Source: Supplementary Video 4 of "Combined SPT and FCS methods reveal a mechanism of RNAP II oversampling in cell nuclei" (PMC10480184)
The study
The authors combine single particle tracking and fluorescence correlation spectroscopy to measure how RPB1, the catalytic subunit of RNA polymerase II, moves in living human U2OS osteosarcoma cells.

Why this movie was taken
It belongs to a separate experiment with far more dye than in their usual single-molecule tracking (10 nM instead of 0.1 nM JF549), so that many molecules are seen across one whole nucleus. The cells stably express an alpha-amanitin-resistant RPB1 fused to a Halo tag and are kept in alpha-amanitin; no other drug is mentioned. Grey/white signal is JF549 bound to Halo-RPB1, imaged live at 37 °C with inclined-sheet (HILO) illumination at 561 nm. This version has the software's ongoing tracking superimposed; the red marks are presumably that overlay, but no colour key is given. Single panel. The experiment is described as a 10 s movie and the setup's usual rate is 10 ms per frame; many frames in this file are repeats, and no clock or scale bar is visible in the frames supplied.

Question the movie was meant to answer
Where in the nucleus is labelled RPB1 detected, and how do the detected spots behave over time?

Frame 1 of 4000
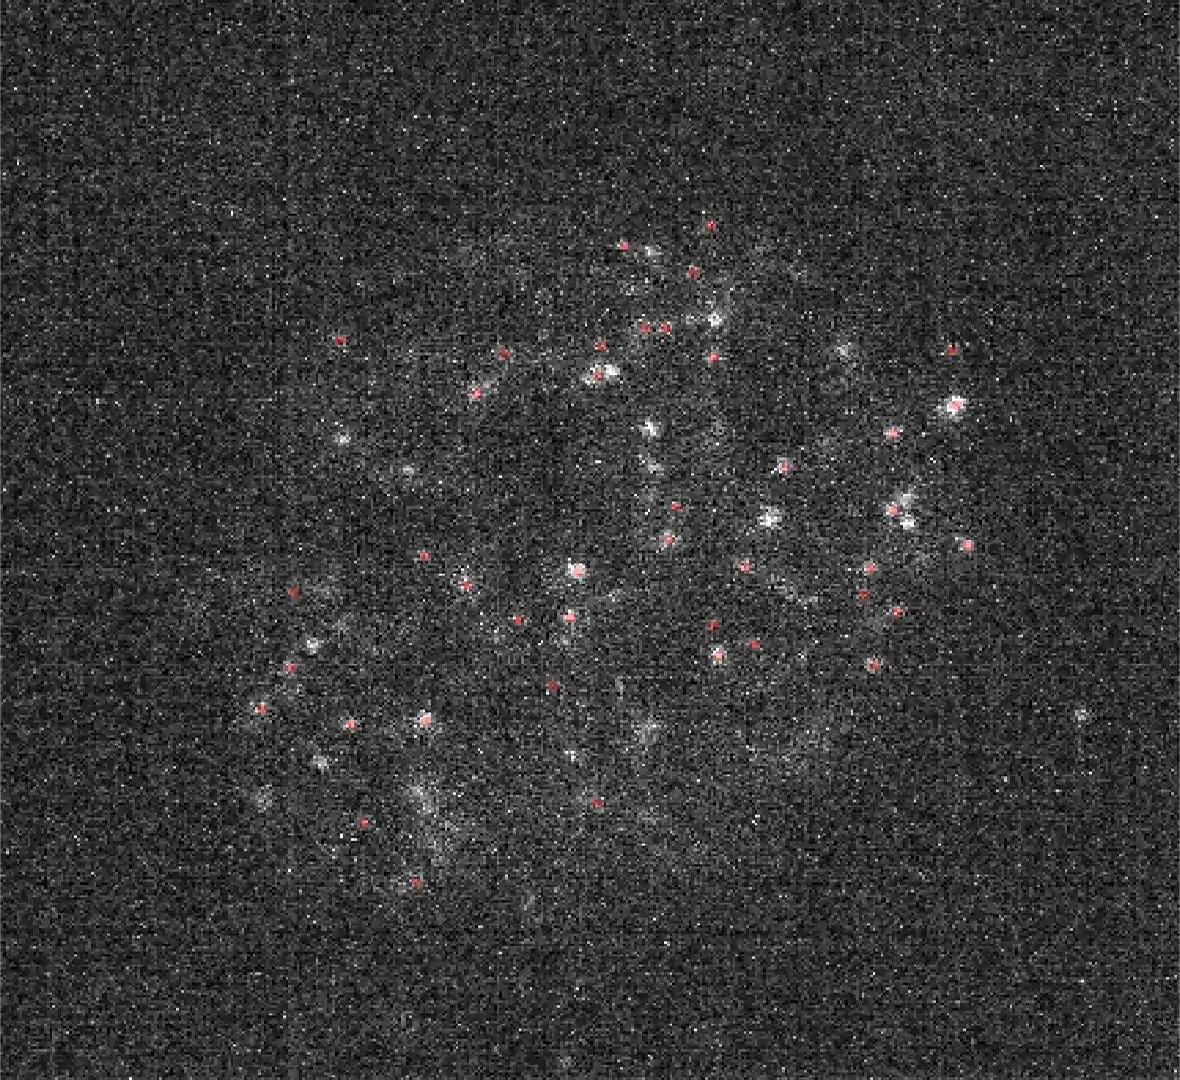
RNA polymerase II, the twelve-subunit enzyme that transcribes protein-coding genes, is seen here through its catalytic subunit, RPB1, in the nucleus of one living osteosarcoma cell. Alpha-amanitin blocks the endogenous enzyme and, as known from other work, triggers RPB1 degradation, so transcription should rest mainly on the resistant Halo-RPB1. Polymerases normally alternate between diffusing through the nucleoplasm, binding chromatin briefly (many attempts at promoters fail), and engaging a gene for seconds to minutes while pausing or elongating. The movie asks where these molecules appear and how long they stay put.

At this moment, labelled RPB1 is spread across a broad, roughly oval area, presumably the nucleus, as dozens of separate spots rather than one dominant cluster. Compact spots probably include polymerases held on chromatin, since a fast diffuser would smear within about 10 ms; the hazier patches could be moving or out-of-focus molecules. The brightest spots and close pairs may hold several polymerases, but dense labelling also produces chance overlap. Sparse gaps might be nucleoli, where RNA polymerase I works, though one frame cannot establish that. An isolated spot well outside the main area could be cytoplasmic RPB1 or stray dye. The tracking marks miss some obvious spots, so they do not count every molecule. Binding itself remains untested until spots are followed.

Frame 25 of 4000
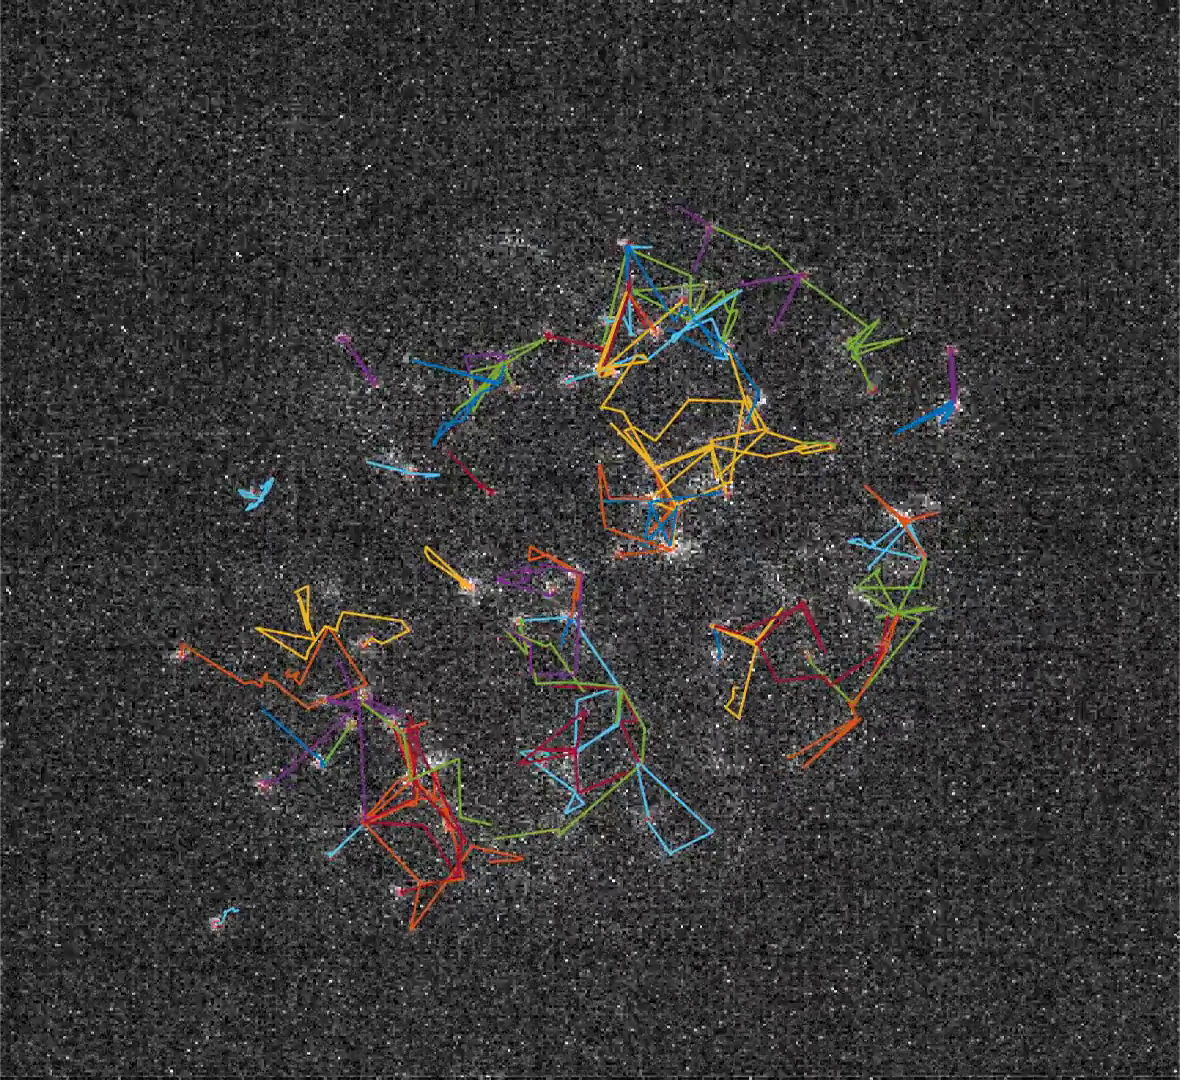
RNA polymerase II now shows two behaviours: some RPB1 stays put while the rest comes and goes. Spots remain near the same sites at the upper-central pair, the far-edge bright spot and one in the lower central nucleus. A newly tracked spot at the opposite edge keeps a compact path. These probably include chromatin-held polymerases, though another molecule arriving at the same site would look similar, and an interval of at most about a quarter second cannot separate a failed promoter attempt from elongation. Other bright spots, including the isolated one outside the nucleus, have disappeared, through diffusion out of the thin focal plane, unbinding, or dye blinking or bleaching.

The lines added by the tracker mostly stay within the presumed nucleus. Many long segments fan out from, and return to, fixed points, suggesting that the software links neighbouring molecules at this dye density. The tangled paths are therefore weak evidence that any polymerase crossed those distances.

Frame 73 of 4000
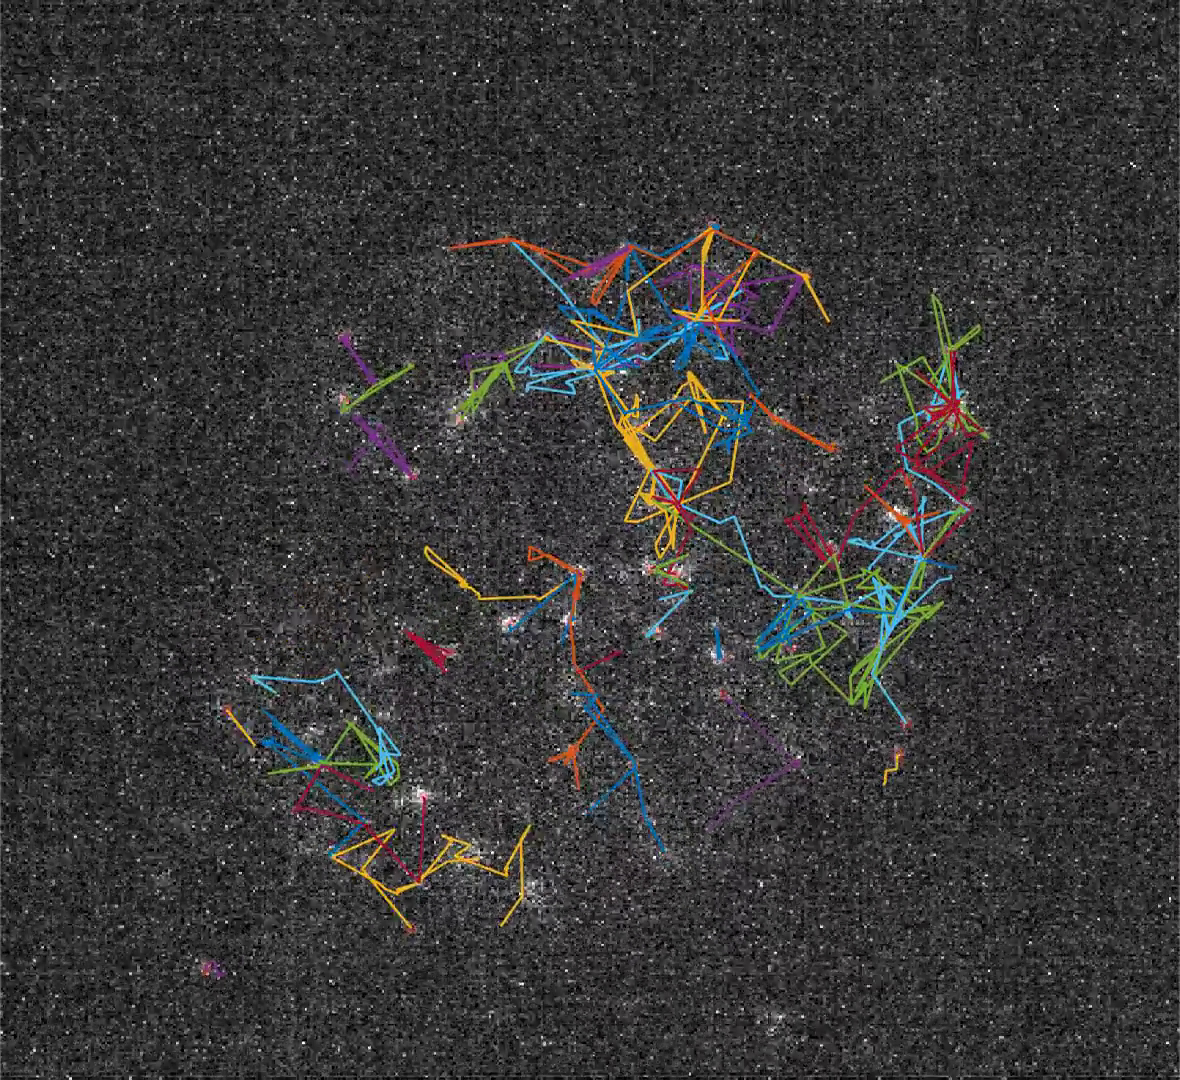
RNA polymerase II keeps a few stable positions while much of the labelled pool turns over around them. RPB1 stays detectable near the same sites at the bright far-edge spot, the spot just below it, one in the centre and one to its side in the lower nucleus. Their recurrence in every sampled frame strengthens the case for chromatin holding, although repeated binding at one site is possible. At 10 ms per frame this spans at most about half a second, less with repeated frames, so promoter attempts, pausing and elongation remain indistinguishable.

Elsewhere, a bright central spot appears late and then looks broader or double, perhaps from new arrivals or local movement. Links thin out in the lower nucleus; focus loss, bleaching or unbinding could each contribute. Spokes multiply around the stationary far-edge spot, supporting mislinking to neighbours. A sparse area left of centre largely persists, making a nucleolus somewhat more plausible but unproven.

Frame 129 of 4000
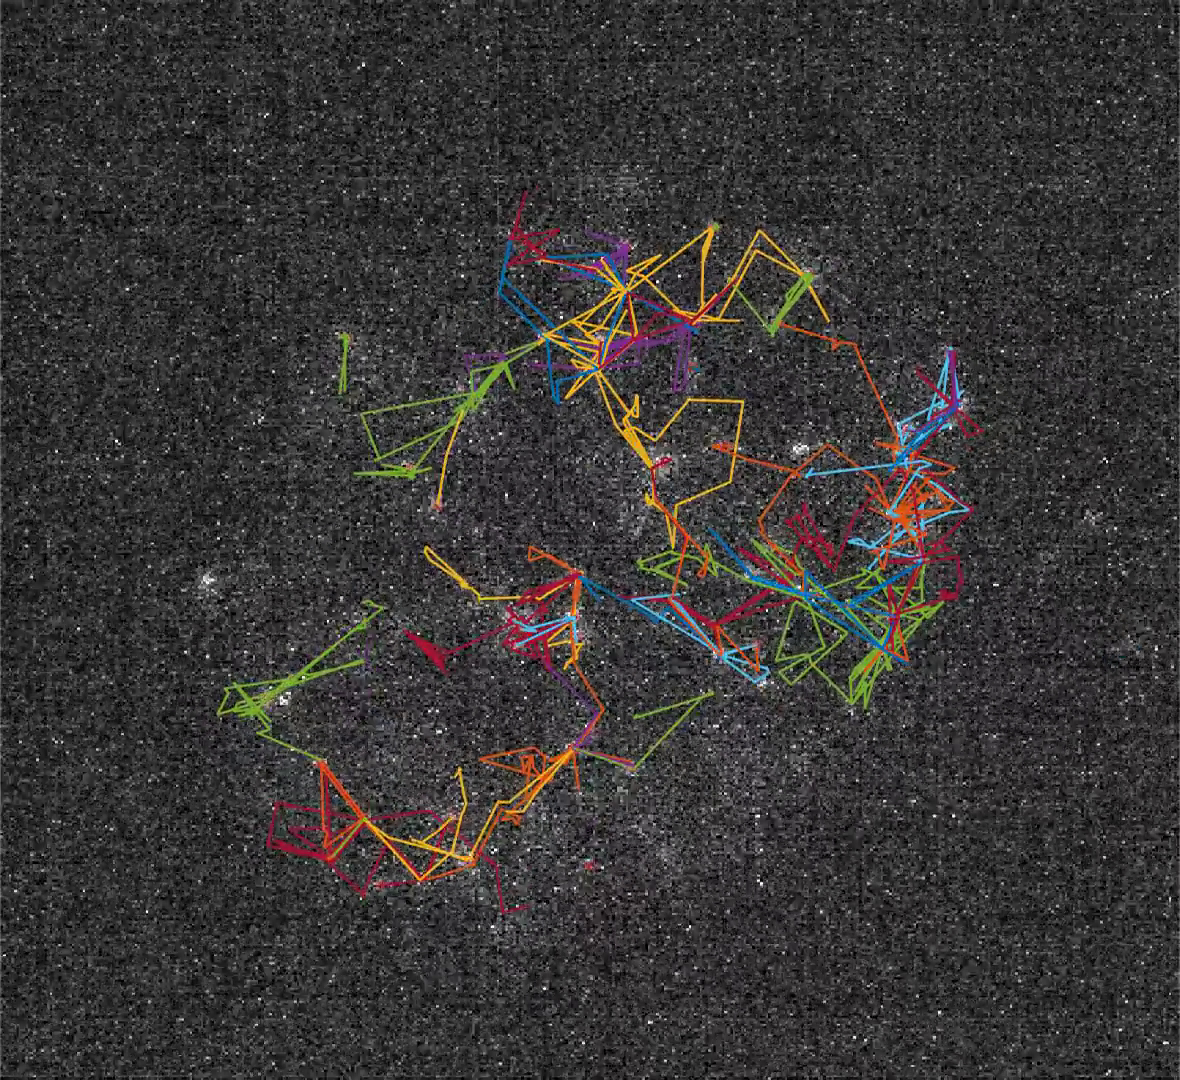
One RPB1 in the upper flank of the nucleus behaves as expected for a polymerase held on chromatin, returning at essentially the same site throughout this interval although its brightness rises and falls. A second site, left of centre, also recurs. Timing is uncertain: single tracks have gained at least five steps in seven file frames, so most file frames must be separate exposures and few can be repeats. At 10 ms each, this interval lasts about 0.56 s and the movie so far about 1.3 s; if the whole file spans the stated 10 s, these become about 0.14 s and 0.3 s. Times given on the 10 s assumption could therefore be up to four times too short. On either scale, brief promoter binding and elongation cannot be told apart.

Near the centre, a bright group forms and then fades, so local crowding can be short-lived; polymerases may have moved away, or their dyes may have blinked or bleached. Haze in the lower nucleus without compact spots probably reflects moving or out-of-focus molecules.

Outside the nucleus, a few spots jiggle locally and then vanish, which could be cytoplasmic RPB1 or stray dye. A bright RPB1 spot briefly appears at the border of the lower track-poor area, so missing tracks alone do not define a nucleolus.

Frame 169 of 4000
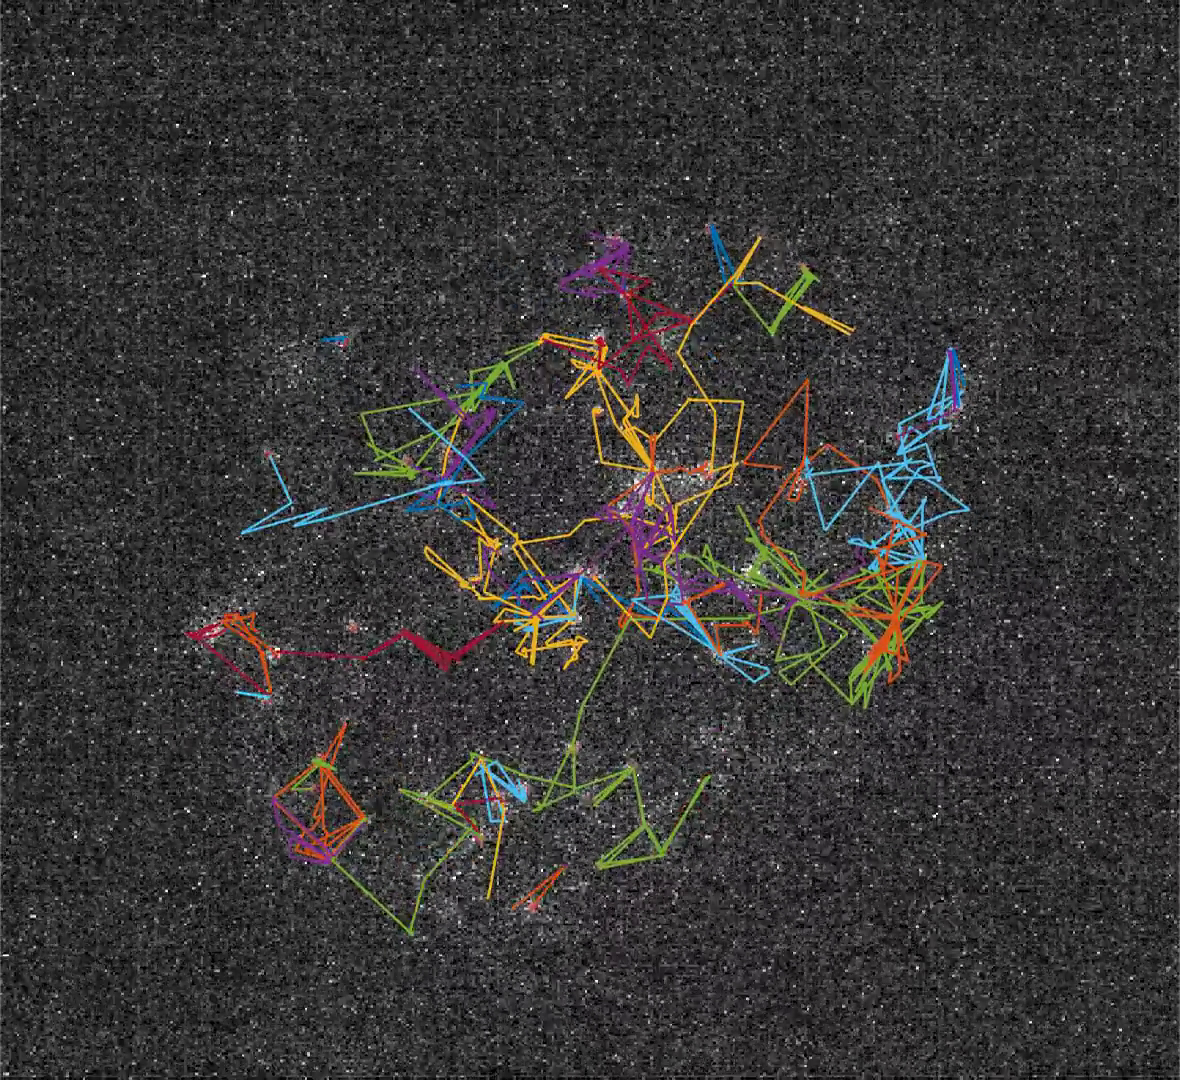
RNA polymerase II keeps revisiting or occupying the central nucleus: RPB1 signal there brightens, shifts slightly, weakens and then forms a fresh cluster by the end of this roughly 0.1 s interval. The earlier note's crowding was therefore brief but not isolated. Several molecules may be meeting in an active neighbourhood, although chance overlap at this dye density explains it too. Beside the sparse area left of centre, one RPB1 spot stays near the same site throughout, consistent with continued chromatin holding.

That sparse area remains rounded and dim while spots come and go around its rim, which strengthens the nucleolus reading without a nucleolar marker to confirm it. The lower sparse area is less exclusive, since compact RPB1 spots briefly appear inside it.

New spots also appear at the left flank of the nucleus, and the tracker then joins them to a separate interior path. In a nucleus of typical size, such a jump would span micrometres within an exposure or two, far too fast for polymerase diffusion, so mislinking is likelier.

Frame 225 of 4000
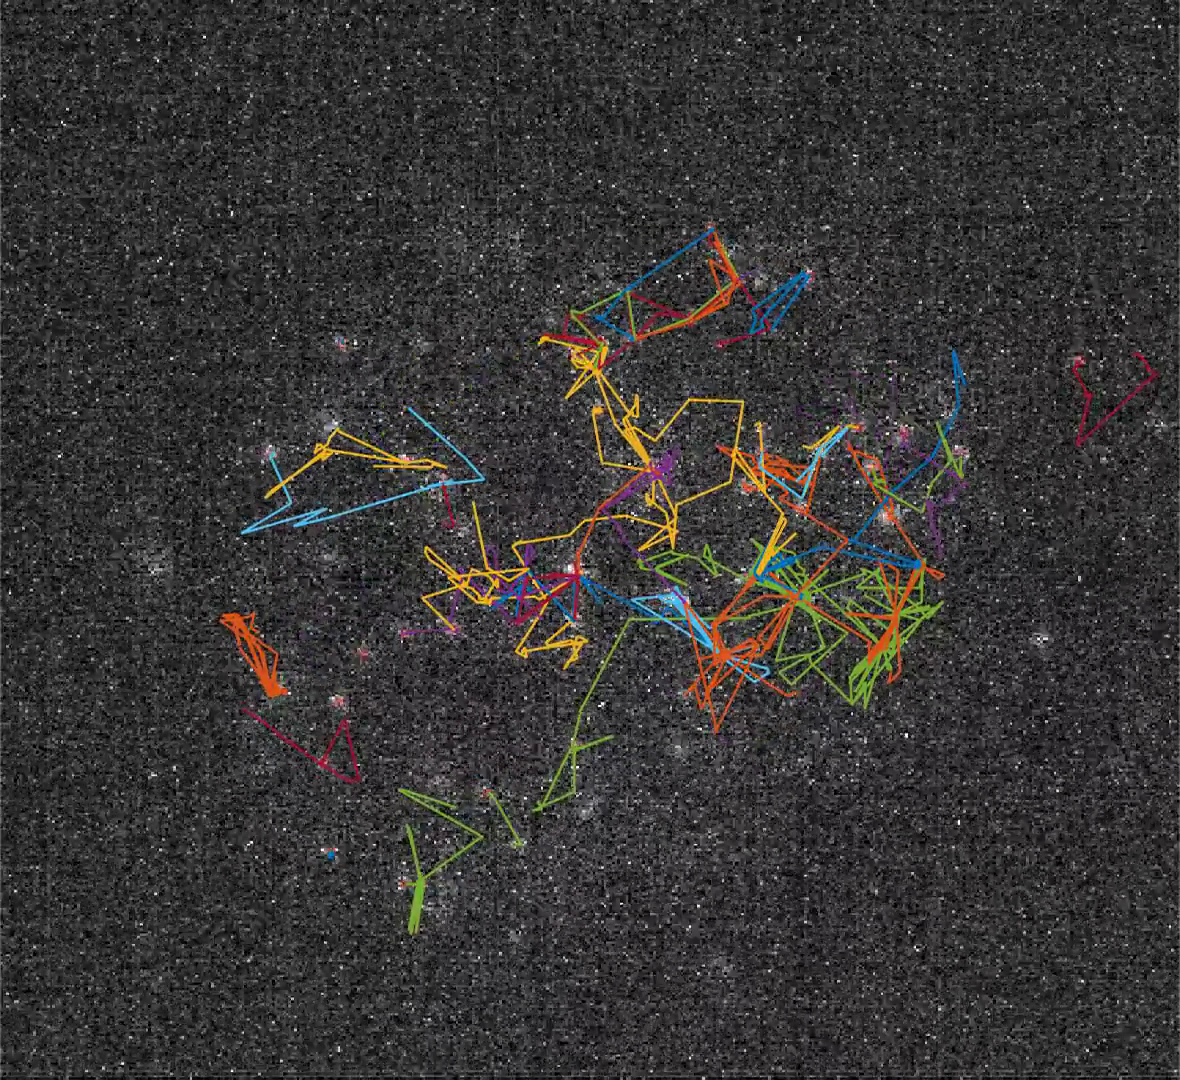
RNA polymerase II activity at the nuclear centre is again short-lived. The RPB1 cluster there loosens into haze, gives one compact bright spot, then fades, all in roughly 0.14 s if the file spans 10 s. Moving molecules that pause briefly or pass through focus would explain this, as would blinking. The centre therefore gives little support for a lasting polymerase cluster.

Meanwhile RPB1 spots multiply along the right flank, several appearing at slightly different sites. Chance arrivals or local shared activity are both possible.

Other RPB1 sites are steadier: spots at the upper left flank and just below centre recur, consistent with chromatin-held polymerase, though a replacement molecule could look the same. The rounded dim area left of centre still lacks a lasting spot, so a nucleolus remains plausible.

Many lower-nucleus and left-flank tracks end while haze persists below, so lost tracks do not show that RPB1 left. Spots newly seen outside the main area could be cytoplasmic RPB1 or stray dye.

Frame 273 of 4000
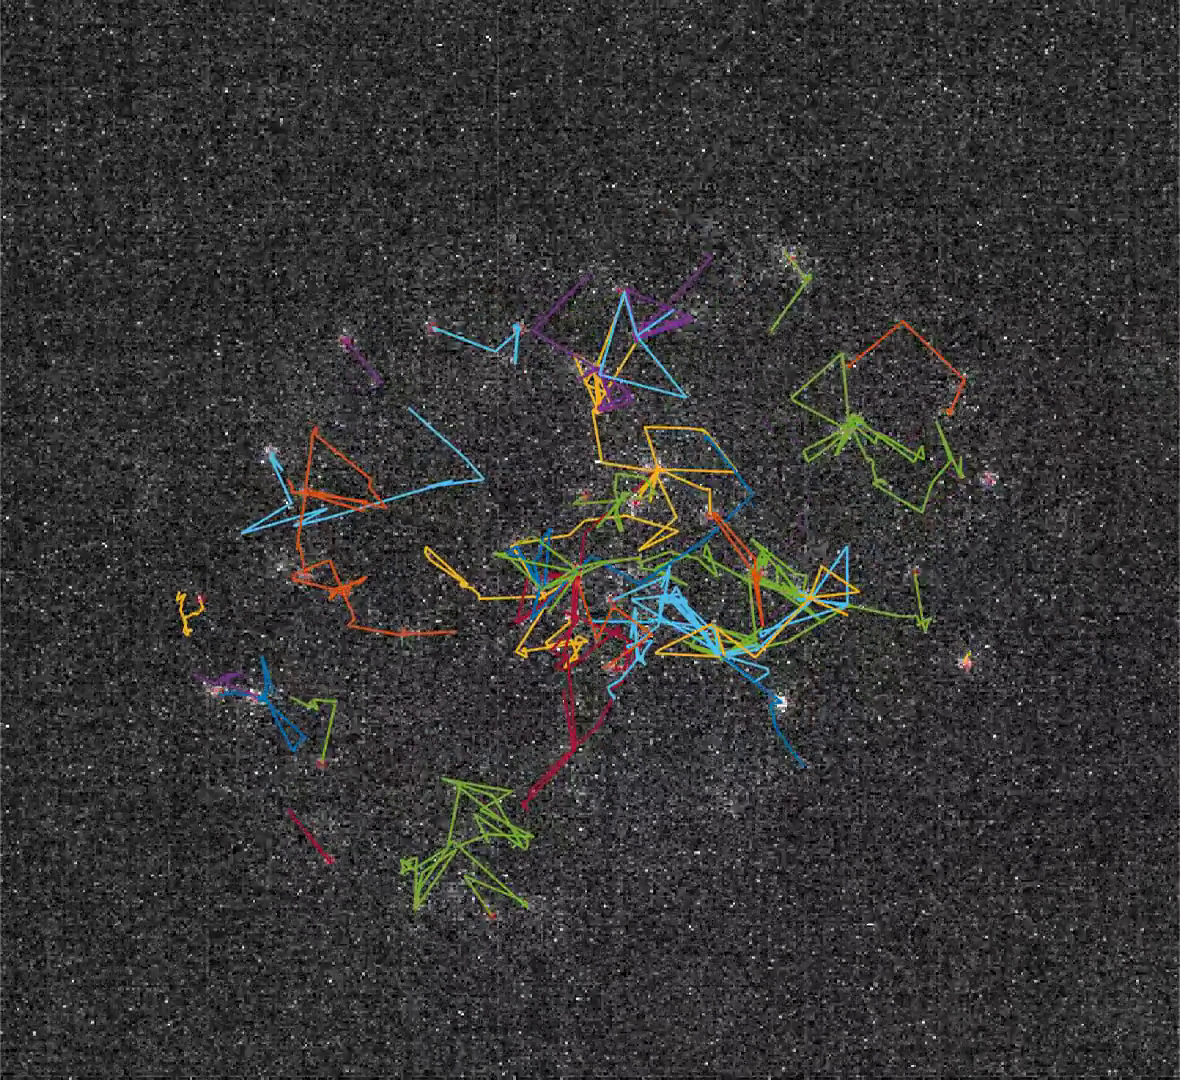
RNA polymerase II holds on at one edge of the nucleus while its local groupings elsewhere form and disperse. RPB1 at the upper left flank recurs at essentially the same site throughout this roughly 0.12 s interval, changing brightness but barely position, which strengthens the case for chromatin binding there. At about 0.7 s into the movie, assuming the file spans 10 s, promoter attempts and elongation still cannot be told apart.

The right flank contains both behaviours. Most of the group noted earlier disperses, but one RPB1 site there, just below the far-edge spot, has recurred at the same place since the first frame and is lost only near the end of this interval, after about 0.67 s. Its signal drops abruptly from a strong level, as one dye bleaching or one molecule leaving would give. Several spots light up around the nuclear centre and mostly fade within about 0.02 s, so chance encounters remain as likely as clustering.

RPB1 also reappears at shifting positions along the lower left flank, suggesting turnover or local motion. The dense right-hand tangle disappears as tracks end, which need not mean polymerase left. The dim area left of centre stays largely empty, still compatible with a nucleolus.

